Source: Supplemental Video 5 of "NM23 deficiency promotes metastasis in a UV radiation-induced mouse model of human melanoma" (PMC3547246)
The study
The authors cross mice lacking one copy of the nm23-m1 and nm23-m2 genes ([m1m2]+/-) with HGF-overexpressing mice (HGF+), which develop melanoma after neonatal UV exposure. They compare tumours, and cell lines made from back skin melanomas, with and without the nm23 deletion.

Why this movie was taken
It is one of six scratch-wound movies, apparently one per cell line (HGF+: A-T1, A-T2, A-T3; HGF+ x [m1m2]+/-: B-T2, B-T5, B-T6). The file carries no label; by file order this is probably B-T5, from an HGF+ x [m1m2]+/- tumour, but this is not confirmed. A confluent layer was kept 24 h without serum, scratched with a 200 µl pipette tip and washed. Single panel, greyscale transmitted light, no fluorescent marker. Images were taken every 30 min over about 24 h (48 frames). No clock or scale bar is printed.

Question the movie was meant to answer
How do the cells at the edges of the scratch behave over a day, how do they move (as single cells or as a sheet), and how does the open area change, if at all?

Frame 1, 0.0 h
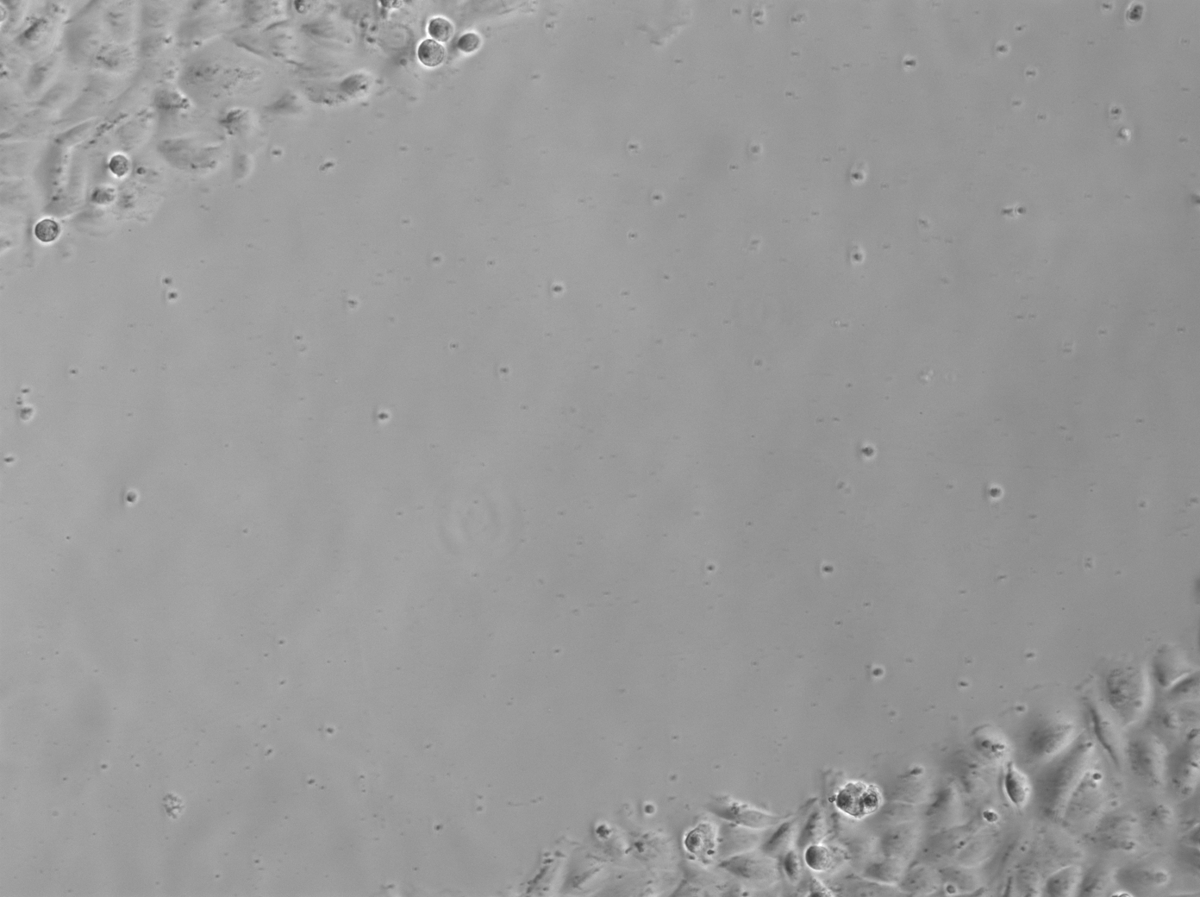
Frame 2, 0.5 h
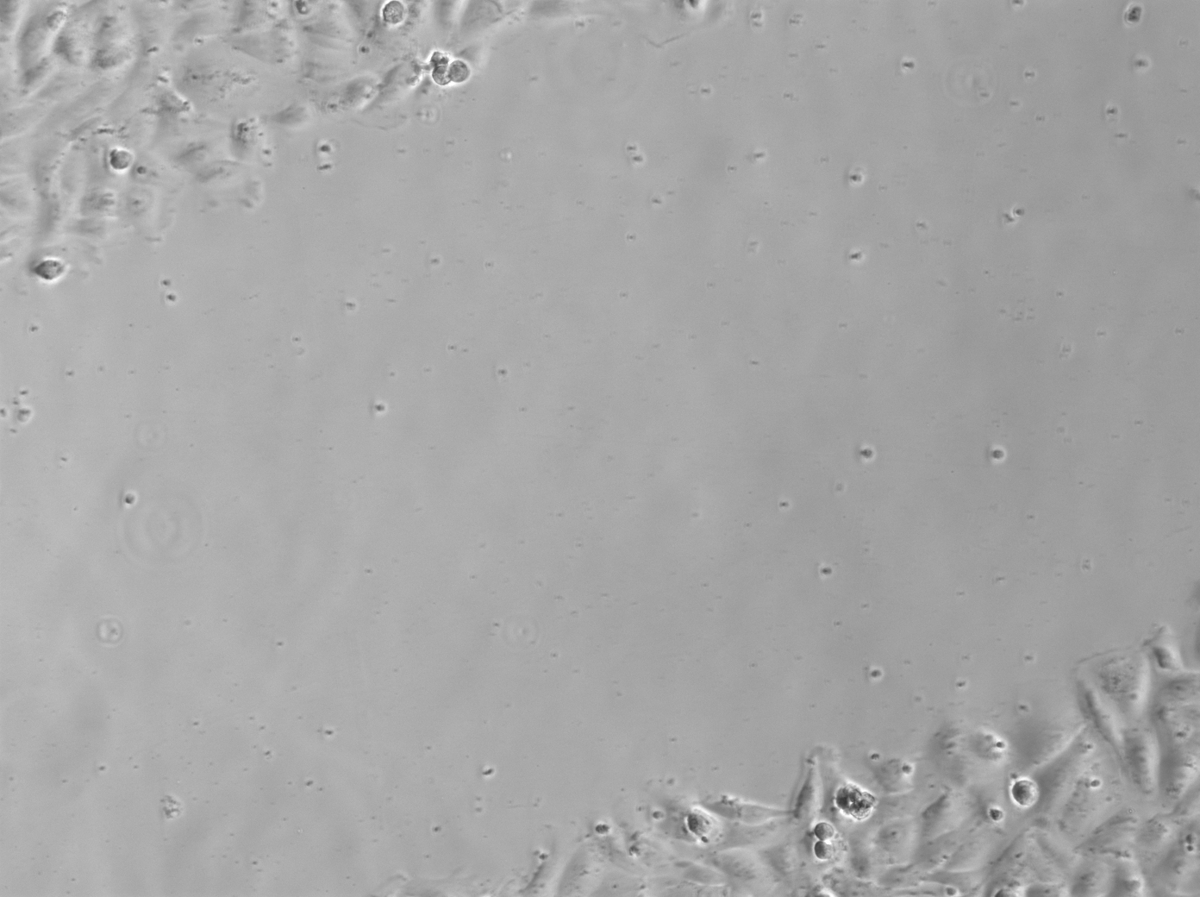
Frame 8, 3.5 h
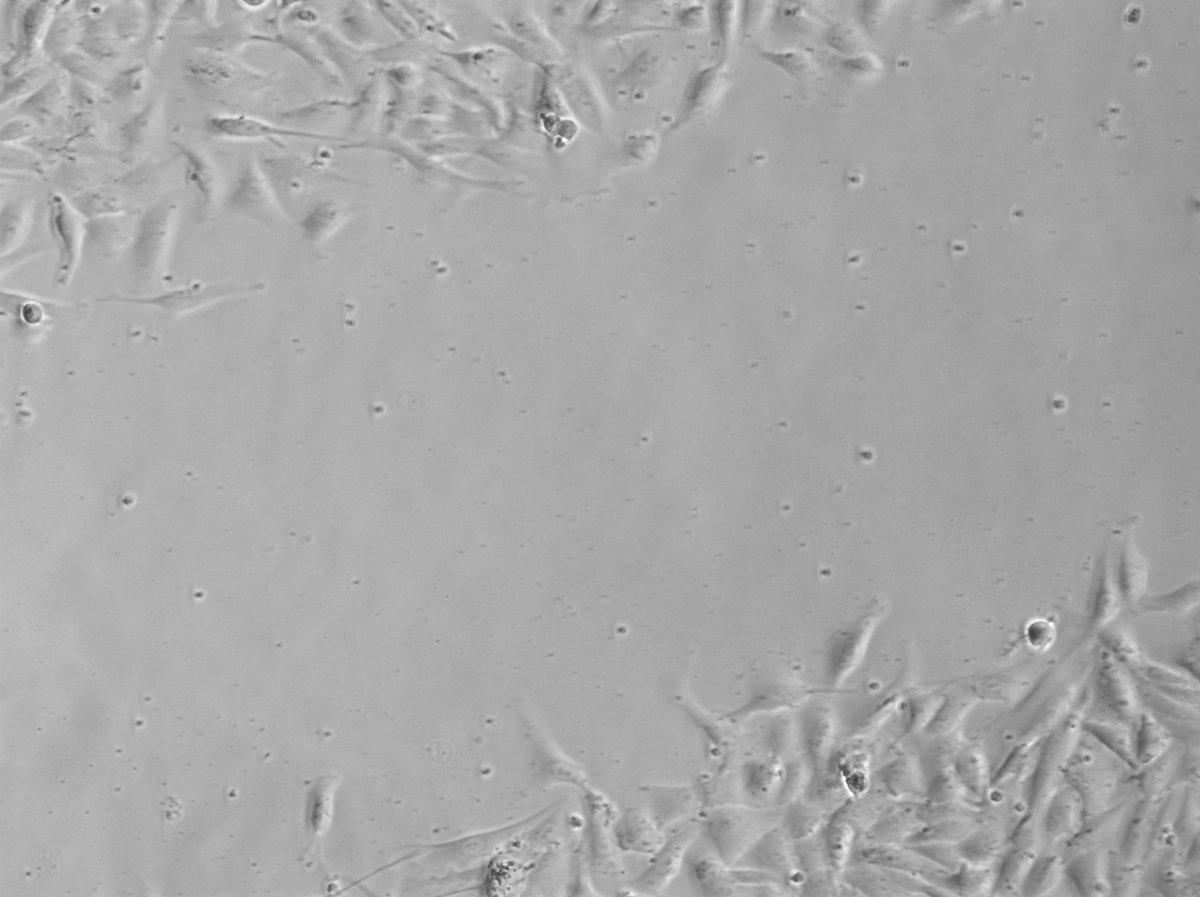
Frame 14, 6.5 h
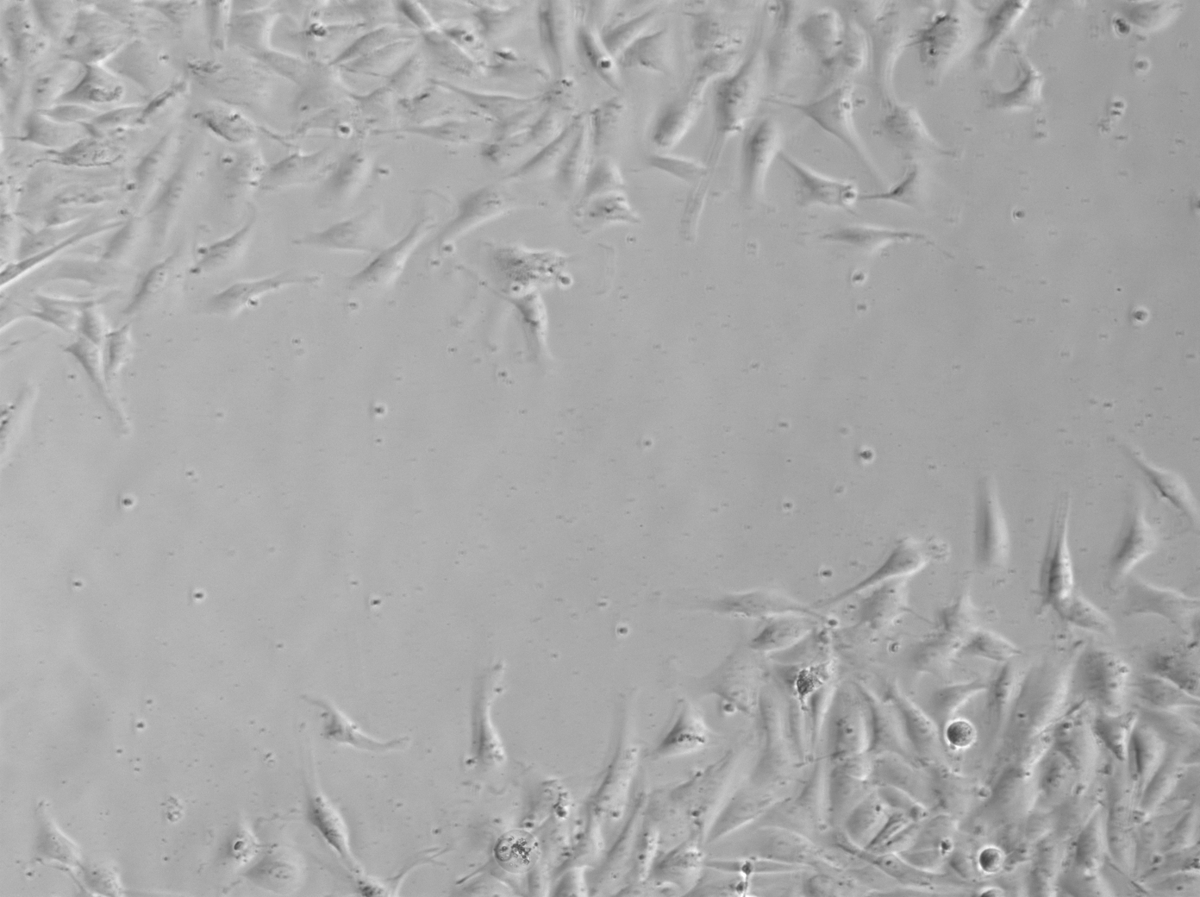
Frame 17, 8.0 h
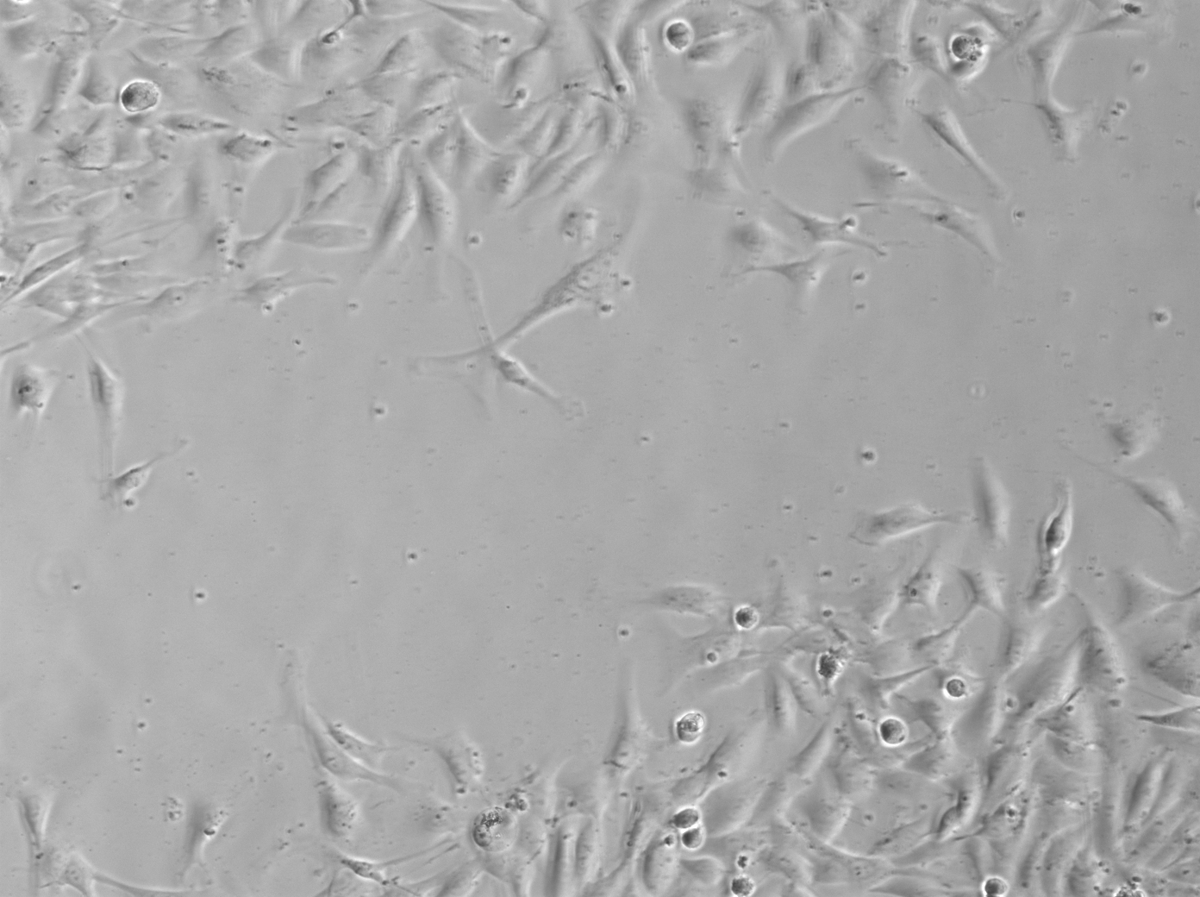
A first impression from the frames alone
A debris cluster is carried outward for about 15 h, then stops where the wound has filled in. The same cluster can be followed from 0 to 23.5 h. It hardly moves for the first 3 h. It then goes outward with little backtracking, by roughly a third of the field height, until about 18 h, and holds almost the same spot to the end. Nearby leaders meanwhile stall, turn and reverse. This suggests steady transport of the layer, or one very persistent carrier cell, beneath the disorderly front. The stop comes as cells crowd around it, so it may mark a local change from flowing to crowded tissue. It could instead mean that the carrier dropped the cluster onto the dish. A second granular cluster, on the upper side, seems to slow earlier (about 13 h) with open space still ahead, which argues against crowding as the only cause.

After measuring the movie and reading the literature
Debris rides out with cells, then parks
One clump of debris moved outward among crawling melanoma cells for about 15 hours and stopped as a cell body next to it pulled away, but whether that cell had been carrying it was not tested.

Not tested: nothing here can show whether the cluster is inside a cell, on one, or on the dish, and only 1 of 3 clusters was checked for a departing cell.

The reader's track is real. A granular, refractile cluster at the lower wound edge, probably dead-cell remains, is identifiable in 48 of 48 frames. It hardly moves for 2.5 h, travels outward at 18-26 px/h until 18 h with 29 of 31 steps outward, then stays put for 5.5 h at 1.7 px/h net. It covers 37% of field height. Its shape becomes nearly fixed after the stop. Stage jitter is too small to explain the run.

The reader offered crowding or deposition. Crowding as the main cause is weakened: coverage around the cluster is no higher at the stop than during travel, and the measured space ahead opens from 0.76 covered at 18 h to 0.27 at 20 h before closing by 21.5 h. The mask can miss thin cells. But the reader's own refuter was not met: local speed falls from about 11 to 6.8 px per frame, and the field from 10.1 to 8.0. A second cluster parks about 1.5 h later. Slowing may contribute.

Close-ups favour being left behind. At 16.5-17 h an elongated cell body lies against the cluster; at 17.5-18.5 h it is farther up and right, joined by a narrowing tail; by 19 h the tail is gone. The outward run ends in that interval, with a small slip back. Against this, the cluster has nearly stopped before the tail is lost, and a still halo surrounds it afterwards, so it may lie in or on a flattened, stopped cell. I put being left behind at 55%.

Whether individual cells or sheet flow carried it is open. Its outward speed exceeds mean local flow, but the flow method misses large steps. In 1 of 5 other movies a still lump moved after a crawling cell touched it, seen by eye; the lump might be a live cell. Run-then-park was not tracked in the other movies.

The source paper's text on this assay and Figure 5 do not describe carried debris. Crawling cells moving cargo are known in Dictyostelium, and ordinary cells engulf dead neighbours. What remains is one example in a melanoma culture. An NM23 homologue acts in worm corpse engulfment, but this unlabelled movie cannot test that. The practical message is caution: one cluster's stop should not be read as a tissue-wide transition.

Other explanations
1. The carrier flattened and stopped with A in or on it (about 25%). For: still halo and rim, frames 39-48. Against: a cell body visibly departs at the stop.
2. Local slowing as tissue fills (about 15%). For: tile speed 11 to 6.8 px/frame around A; field 10.1 to 8.0; A and C both park at 18-19.5 h. Against: ring coverage is no higher at the stop than during travel, and space ahead opens; C also paused at 7.5-13.5 h. Coverage around C was not measured. A contribution is not excluded.
3. Transport by sheet flow, a question about the run rather than the stop: not settled. A moved about 12 px/frame outward against mean local flow 5.2 (frames 6-15) and 2.4 (frames 26-35), but the tile search stops at 16 px while A took steps up to 36 px, and about 30% of tiles failed, so the flow is biased low.
4. Deposited debris from some other cause, or a tracking/drift artefact (about 5% together; artefact under 2%).

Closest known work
Nearest: PMC6364505 (opened in passages): Dictyostelium cells pick up and move particles by unspecific adhesion. Same: crawling cells moving inert cargo. Differs: amoebae and added particles. Left as new: at most one natural example with debris among mouse melanoma cells, with a possible drop.
PMC7864402 (opened in passages): ordinary cells engulf dead cells, even in mitosis. Uptake is unproven here.
PMC3962447 (opened in passages): worm NM23 homologue loss leaves apoptotic corpses; genotype is not tested here.
PMC5990758 (opened in passages): rising density slows sheet migration; supports rival 2.
PMC2195451 (abstract opening only): phagokinetic-track assay.
PMC5674152 (abstract opening only): migrasomes left on broken retraction fibres; smaller structures.

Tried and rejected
Automatic template tracking lost the cluster; replaced by hand seeding. Drift run returned nothing and its repeat was weak. Distance to the front was too noisy to use. Tile flow recovered a synthetic (6,-5) shift but cannot see steps above 16 px, so 'faster than the tissue' is not claimed. Not run: tracks of individual neighbours and leaders, coverage around C, departures at B and C, and run-then-park tracking in the other movies.

